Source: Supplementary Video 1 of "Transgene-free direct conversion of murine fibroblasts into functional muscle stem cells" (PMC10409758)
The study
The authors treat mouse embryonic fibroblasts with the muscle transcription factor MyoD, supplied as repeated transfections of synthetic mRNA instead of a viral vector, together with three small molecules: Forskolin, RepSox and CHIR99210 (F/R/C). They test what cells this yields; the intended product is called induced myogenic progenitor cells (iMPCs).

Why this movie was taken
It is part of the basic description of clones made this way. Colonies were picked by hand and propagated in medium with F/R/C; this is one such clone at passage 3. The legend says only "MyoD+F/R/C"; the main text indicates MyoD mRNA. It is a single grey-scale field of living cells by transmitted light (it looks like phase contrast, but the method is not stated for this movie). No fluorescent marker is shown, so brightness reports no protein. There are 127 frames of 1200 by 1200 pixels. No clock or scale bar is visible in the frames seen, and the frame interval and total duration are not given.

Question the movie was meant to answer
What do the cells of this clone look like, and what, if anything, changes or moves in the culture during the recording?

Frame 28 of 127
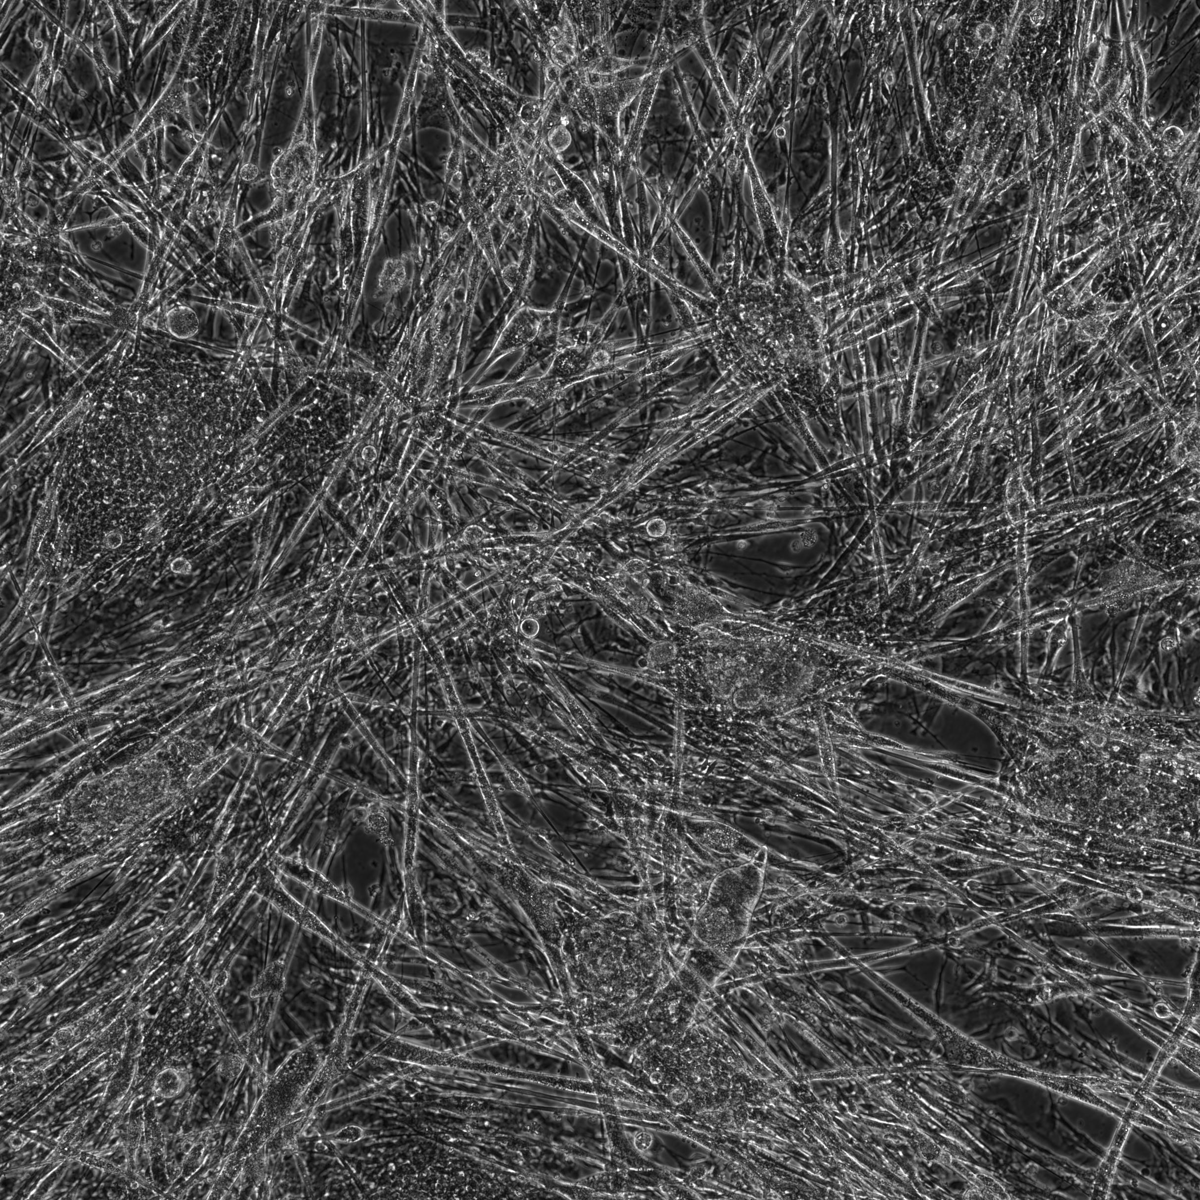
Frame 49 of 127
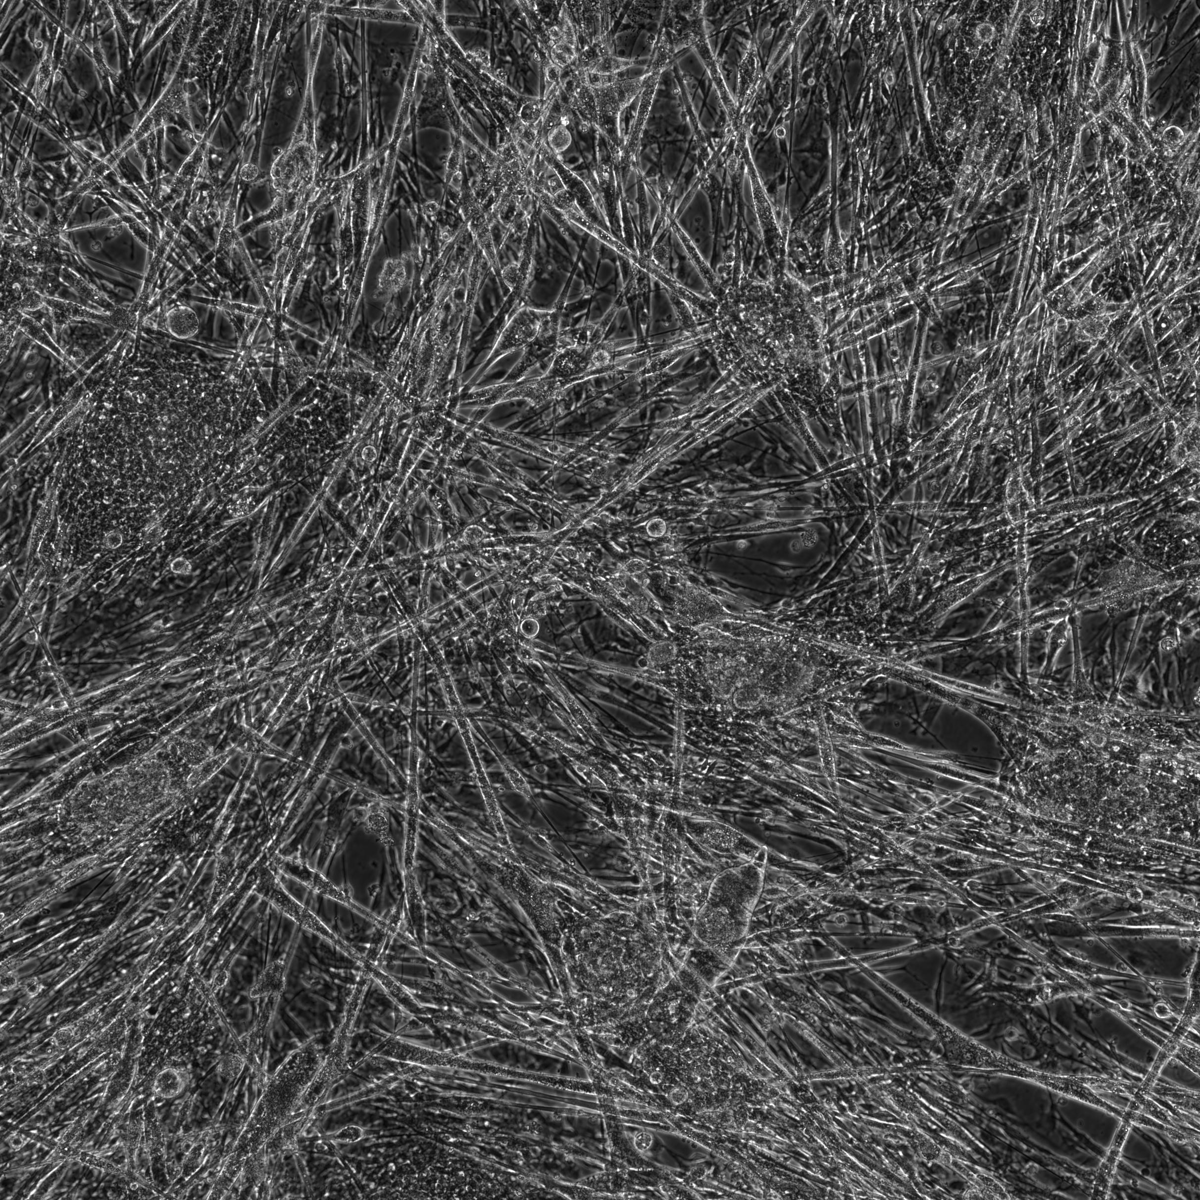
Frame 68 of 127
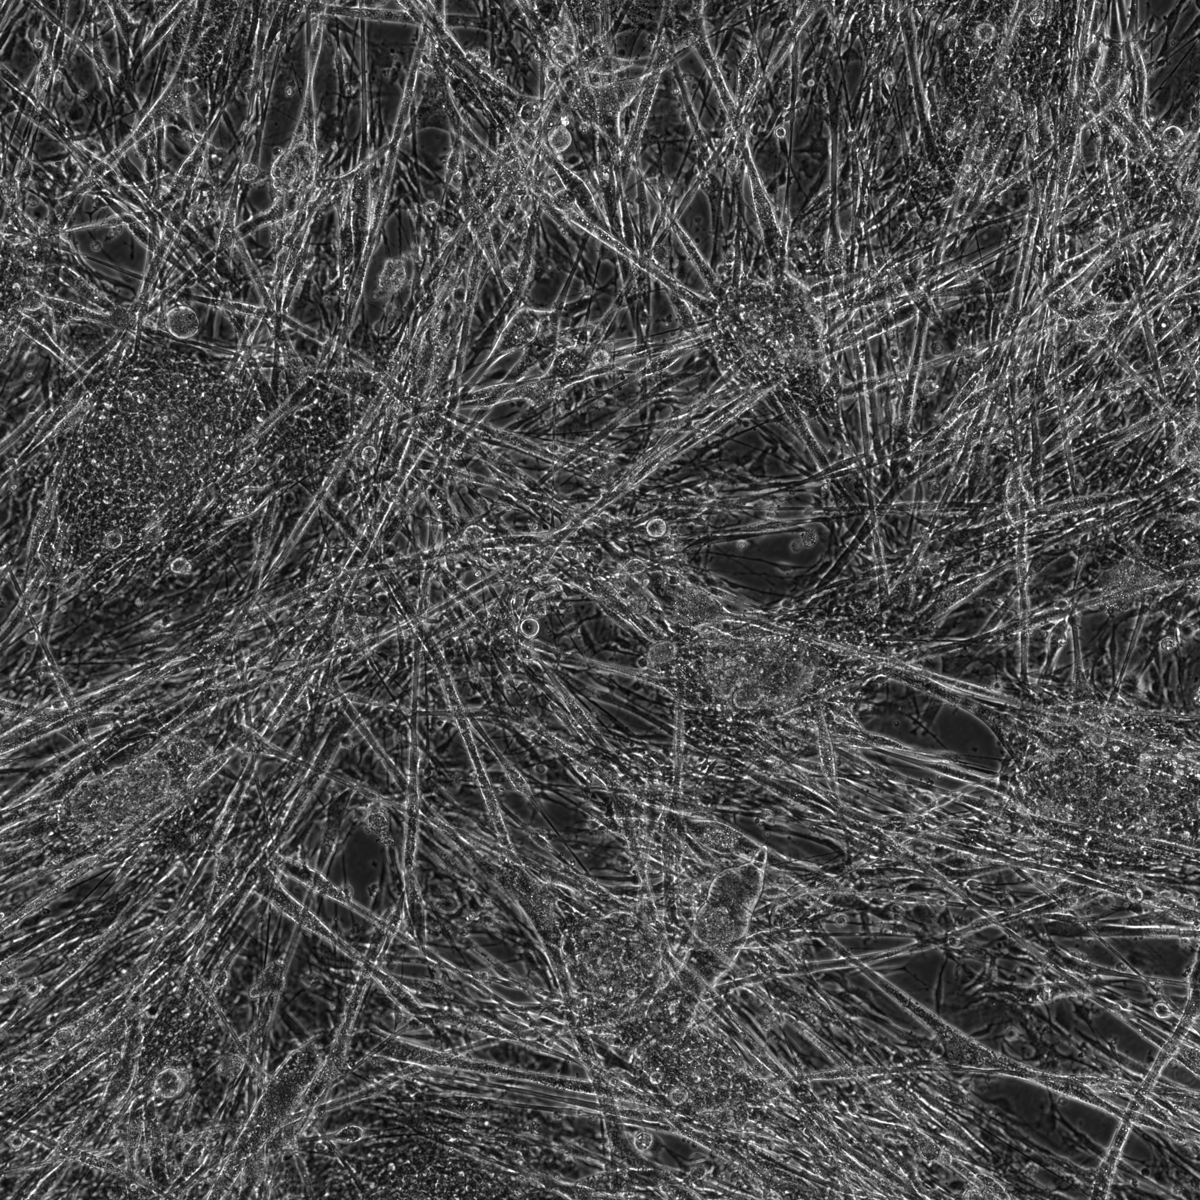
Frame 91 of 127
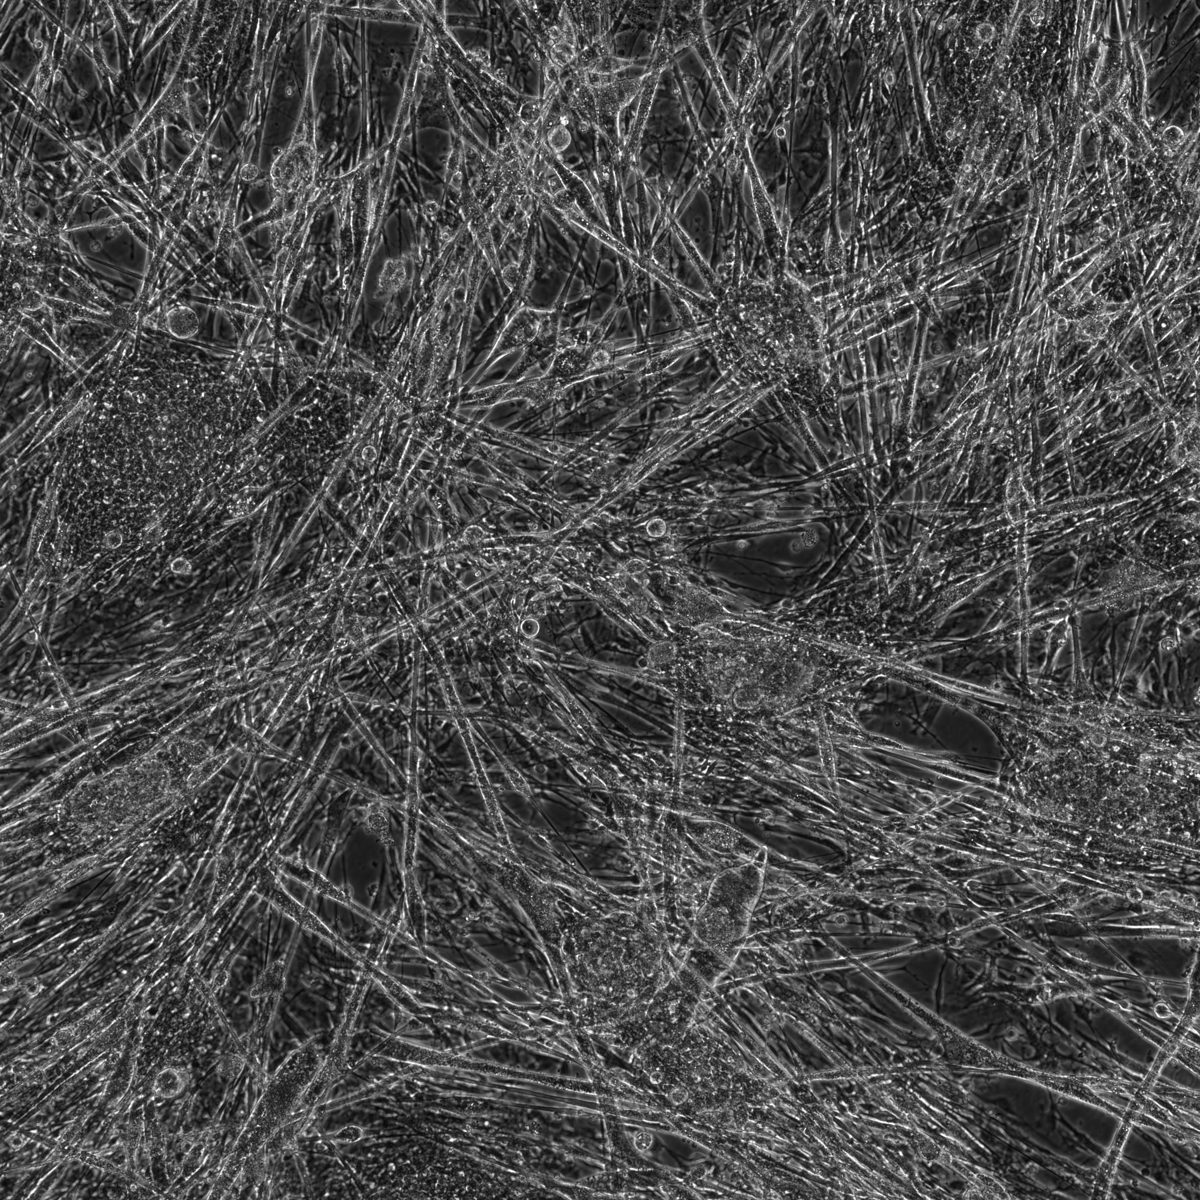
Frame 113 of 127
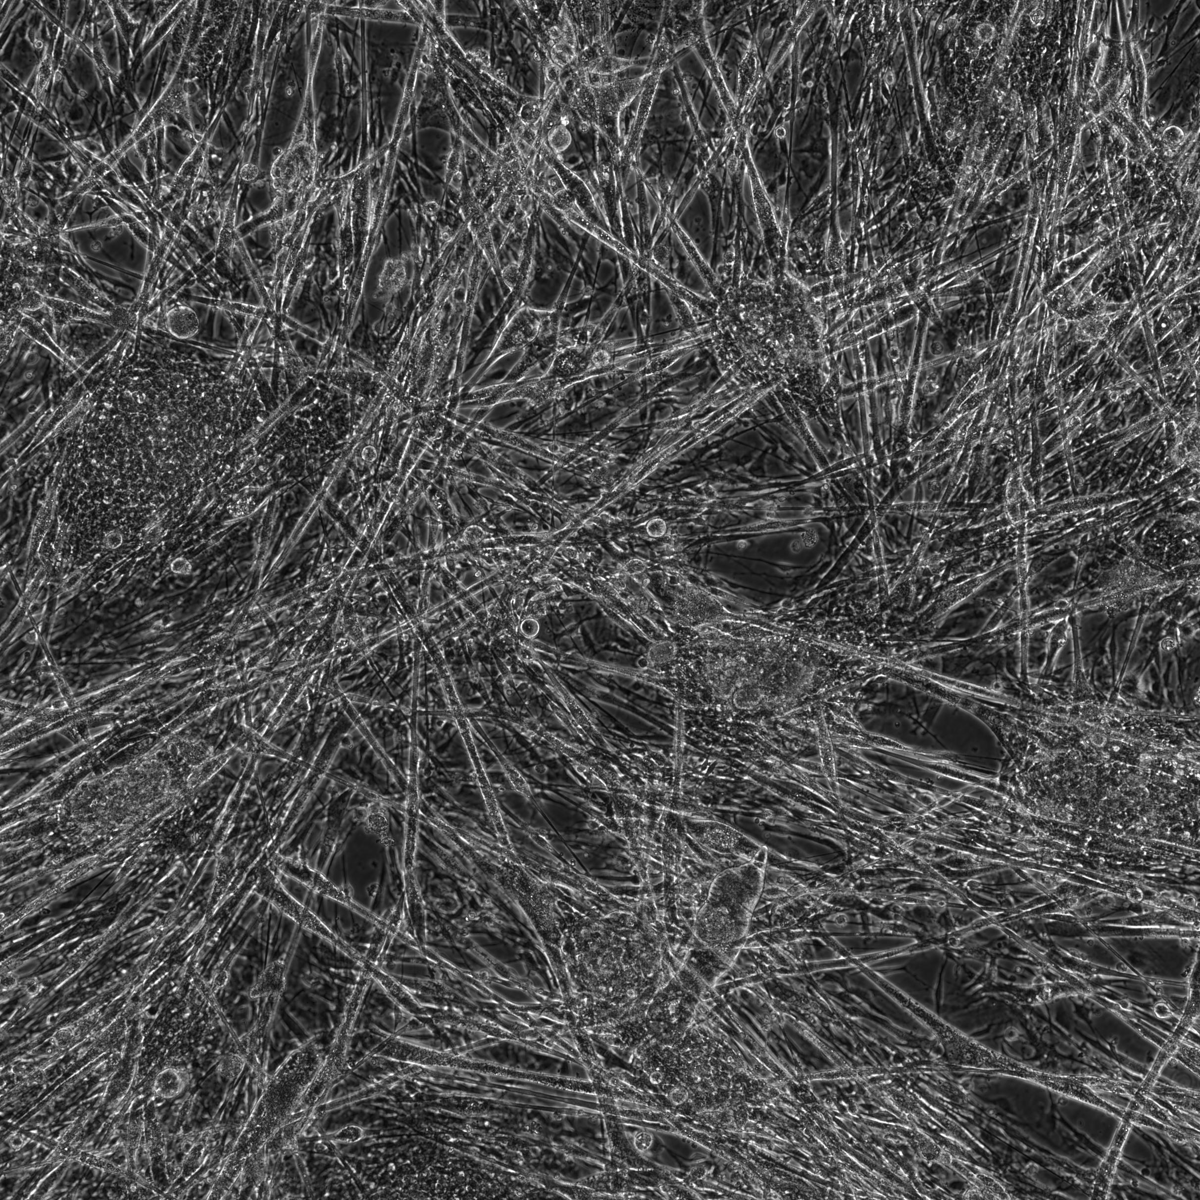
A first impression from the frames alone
Sporadic contractions follow network beats with a lag, as if near-threshold fibres are recruited. Contractions of fibres outside the regular network fall at 12 separate times, and 11 of these peak one to two frames after a network beat. Chance would put roughly a fifth to two fifths there. The lag is longer than most of the spread within the network, which argues against these groups being ordinary network members that beat at full strength only now and then. Inference: a small current, or the tug of a neighbour opening stretch-sensitive channels, may push them past threshold. The events are few and the groups were chosen after viewing.

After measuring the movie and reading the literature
Silent muscle fibres occasionally answer the network's beat
In one movie of reprogrammed mouse muscle, five fibre bundles each gave three to five occasional contractions, and these came just after a beat of the surrounding network at 12 of 13 separate times, as if a beat sometimes triggers them; the cause was not tested.

What triggers these contractions is untested: the movie has no voltage, calcium or blockers, no frame interval and no companion movie. What can be counted is this. The culture is a dense mat of myotubes, many of which twitch together 23 times, every 5.3 frames. Five other bundles, four found by the first reader and one by a search blind to place, contract only three to five times each. Their events occur at 13 separate times, and 12 fall in the same part of the cycle, just after a network beat.

The evidence against comes next. A sixth group in the top-left corner is not visibly locked, and one centre event comes late in the cycle, before the next beat. No group is significant by itself. Yet sliding each group in time while keeping its own rhythm rarely gives such alignment, even when the unlocked group is included (p=0.002), and no single group carries the result (p=0.002-0.003). A second detector found all but one event, and it detects injected copies of one event at 15% size whatever the phase.

The delay is real but needs correction. All sporadic areas reach half-rise later than every one of 550 network tiles. Most are also slower, so half-rise, 1.1-1.8 frames after the network, is a fairer measure than the peak.

In two bundles, lower-left and left margin, contraction is clearly all-or-none: size varies by about 2%, and on other beats the fibres move under 8% as much. Flanks and centre are less clean, and the top bundle cannot be judged because beating fibres overlie it.

Electrical coupling is my preferred cause (about 50%), because neuron-free myotubes show subthreshold potentials attributed to firing neighbours. The nearest paper, on aneural mouse myotubes, already shows synchronized networks in which not every site joins each spike. Two rivals stay open. Fibres may fire by themselves in bursts, biased by the network: events cluster in time (p=0.048), which speaks against a constant chance per beat. Or fibres may be tugged: passive movement does not separate locked from unlocked groups, but there is only one unlocked group. Event beats were not measurably larger, though a small difference is not excluded.

The source paper calls the clone contractile; the passages and figures inspected, including Supplementary Fig 5 on these clones, report no contraction timing. The pattern is real in this movie and is a contraction-level case of known coupling in cultured muscle. Calcium imaging with junction block and myosin block would decide the cause.

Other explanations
1. Mechanical tug opening stretch-sensitive channels (about 20%). For: every area moves slightly on each beat and 20% onset falls near the beat's peak. Weakly against: passive movement does not sort locked from unlocked. Only one unlocked group exists; lower-left, left margin and left flank (0.71, 0.72, 1.14) move less than it (1.28), while centre and right flank (2.07, 2.58) move more. Optical flow did not show stretch direction. Not excluded.

2. Slow or bursting self-firing fibres biased in phase by the network, rather than silent ones recruited (about 20%). For: temporal clustering (p=0.048), top bundle intervals near 3 beats, near-regular unlocked top-left rhythm, off-phase centre event. Against: irregular near-whole multiples in lower-left (6, 7) and flanks (1, 4). Still needs coupling.

3. Intermittent conduction failure into a fused branch: not separable from the electrical route and counted within it. A check offers it as an alternative.

4. Chemical signal or contaminating neurons (about 5%). Not testable here.

5. Chance, selection or analysis artefact (about 5%). For: few events; five-group set chosen after viewing. Against: all-six test p=0.002, leave-one-out, injection.

6. Passive pulling by unusually large beats: unlikely; events are local while the network beat is ordinary.

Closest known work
Nearest: PMC6190753 (opened, passages and one section). Aneural mouse myotube cultures synchronize across a chip; activity propagates at about 0.2 m/s; not all electrodes participate in each spike. Same: network beats with intermittent participation. Different: electrical, primary cells; the parts read do not analyse late onset or size of the occasional participants.

PMC5095645 (opened, passages). Rat myotubes without neurons; subthreshold potentials attributed to current from coupled neighbours below threshold, or to branch-point failure. Same: mechanism inferred here. Different: electrical; no occasional contraction tied to a network phase in the passages read.

PMC5797104 (opened, passages). Theory of mechanically paced cardiomyocytes with bursting between own and imposed rhythm. Bears on rivals 1 and 2; cardiac, theoretical.

PMC5760720 (abstract only): spontaneously contracting myotubes from human iMPCs.

Left as new: the contraction-level description, in five bundles of one reprogrammed culture, of occasional contractions starting at a fixed delay later than the network's own spread.

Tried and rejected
Drift, repeated frames, slow baseline: not the cause. Detector blindness by phase: excluded for the lower-left waveform. Dependence on any one group or on the upper-right fibre: none. Larger or early beats recruiting: no effect seen, small effect not excluded. Longer interval after event beats (5.39 vs 5.23, p=0.044, uncorrected among three): not taken as a finding. Shared trigger across groups: not needed (16 group-beats on 12 distinct beats; 12.1 expected, 95% 10-15), but the test is weak. A constant chance per beat, stated in my first draft: withdrawn because of clustering. Passive movement as strong evidence against tugging, also in my first draft: withdrawn (3 areas below, 2 above the unlocked group). Optical flow for stretch direction: uninformative.

